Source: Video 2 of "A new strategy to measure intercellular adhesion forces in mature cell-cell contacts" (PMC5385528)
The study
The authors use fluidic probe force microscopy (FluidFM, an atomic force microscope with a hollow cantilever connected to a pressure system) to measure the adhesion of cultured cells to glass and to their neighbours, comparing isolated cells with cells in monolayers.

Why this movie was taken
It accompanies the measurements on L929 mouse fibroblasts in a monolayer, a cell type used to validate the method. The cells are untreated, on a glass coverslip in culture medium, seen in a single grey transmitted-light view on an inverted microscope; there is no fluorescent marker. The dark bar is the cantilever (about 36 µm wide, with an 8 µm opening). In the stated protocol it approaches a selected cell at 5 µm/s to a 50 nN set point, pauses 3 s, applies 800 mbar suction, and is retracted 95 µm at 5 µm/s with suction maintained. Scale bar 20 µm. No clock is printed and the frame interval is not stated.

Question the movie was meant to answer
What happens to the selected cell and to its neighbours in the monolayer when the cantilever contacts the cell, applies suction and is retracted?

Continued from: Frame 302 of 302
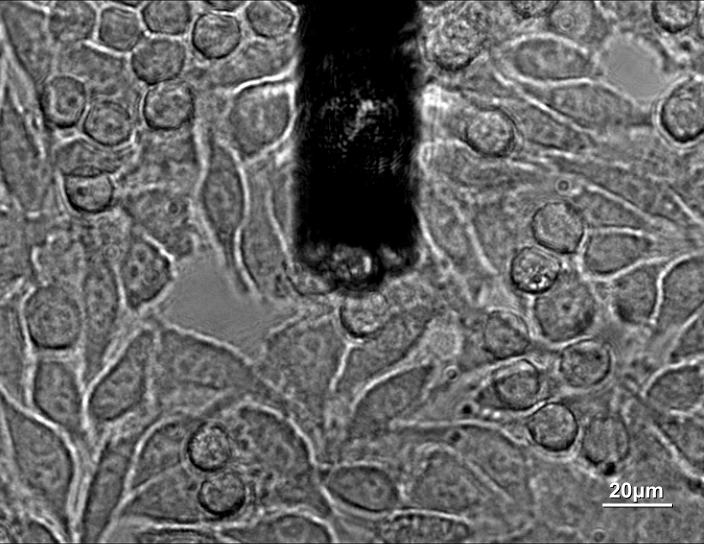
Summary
Each L929 fibroblast is held to the glass by substrate adhesions and, more loosely, to its neighbours; actomyosin tension keeps it spread against these attachments. Lifting one cell loads both sets of bonds. No clock is printed, so times are frame numbers.

In frames 1-8 the probe is positioned over an intact, unloaded layer. The gap then closes steadily until about frame 96, when the focus shift stops abruptly, probably at contact. During the hold to about frame 145, a small lasting change appears only at the aperture (frames 107-108), possibly the onset of suction. From about frame 146 to 247 the approach is retraced in reverse and beyond it. If this is the stated 95 µm ramp at 5 µm/s, the movie runs at about 5 frames per second and the hold lasted roughly 9 s, longer than the stated 3 s. During the pull the tip no longer looks as it did at equal defocus on the way down: the cell margin beside it changes (frames 150-172) and granular material gathers at the opening (frames 181-245). When the probe slides away in frames 248-255, it uncovers a smooth patch, and a compact body is distinct at the aperture by frame 263. By frame 302 the patch, about 30 by 25 µm, lies beside well-resolved cytoplasm and is almost certainly bare glass.

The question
The movie answers much of this. The selected cell was very probably pulled off whole. Before the pull, the parts of the site exposed in frame 1 carry the texture of a spread cell; afterwards the site is as featureless as the distant cell-free gap (frame 302). The tip, clean during the approach, carries a rounded body (frames 263-302). Contact and the start of retraction can be timed approximately, and suction only tentatively. The moment of final rupture cannot, because the cantilever covers most of the target.

The neighbours answer clearly. They stay attached, with no visible tearing, dragging or strands. Most shift by about 0.2 µm or less during the pull; the border under the tip appears to shift up to 0.4 µm, possibly an optical effect of losing its partner. At the end the spread neighbours that can be compared lie within about 0.1 µm of their frame 1 positions. Adhesion force, and the cell-cell share of it, requires the force curves.

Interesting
First, the neighbours are hardly disturbed and their new free edges neither recoil nor advance through frame 302. In Supplementary Video 1 of the same paper a large, flat cell leaves strands at the tip and a dark, folded edge at a neighbour, so gross tethering would probably be visible here. The L929 neighbours may carry little tension across their contacts, consistent with their loose colonies and lack of gap junctions (PMC2246987), being held mainly by their own substrate adhesions. Confidence is moderate, since brief recoil under the cantilever would be hidden. Laser cutting of borders, traction microscopy and longer imaging of gap closure would test this, as would comparison with cadherin-expressing L cells.

Second, the vacated site looks clean. The bonds to glass may have failed without leaving much cell material, or adhesion remnants may be too thin to see. Confidence is low. A membrane dye plus labelled integrin or vinculin, viewed by TIRF after removal, would distinguish these.

Third, rounded cells persist in clusters, some apparently overlapping spread cells (frames 84 and 302). They could be mitotic, poorly attached or piled up, since L929 cells are reported not to be contact-inhibited (PMC2246987). I am confident of their thickness but not of the cause. DNA and phospho-histone H3 staining, confocal stacks and detachment forces for rounded versus spread cells would help.

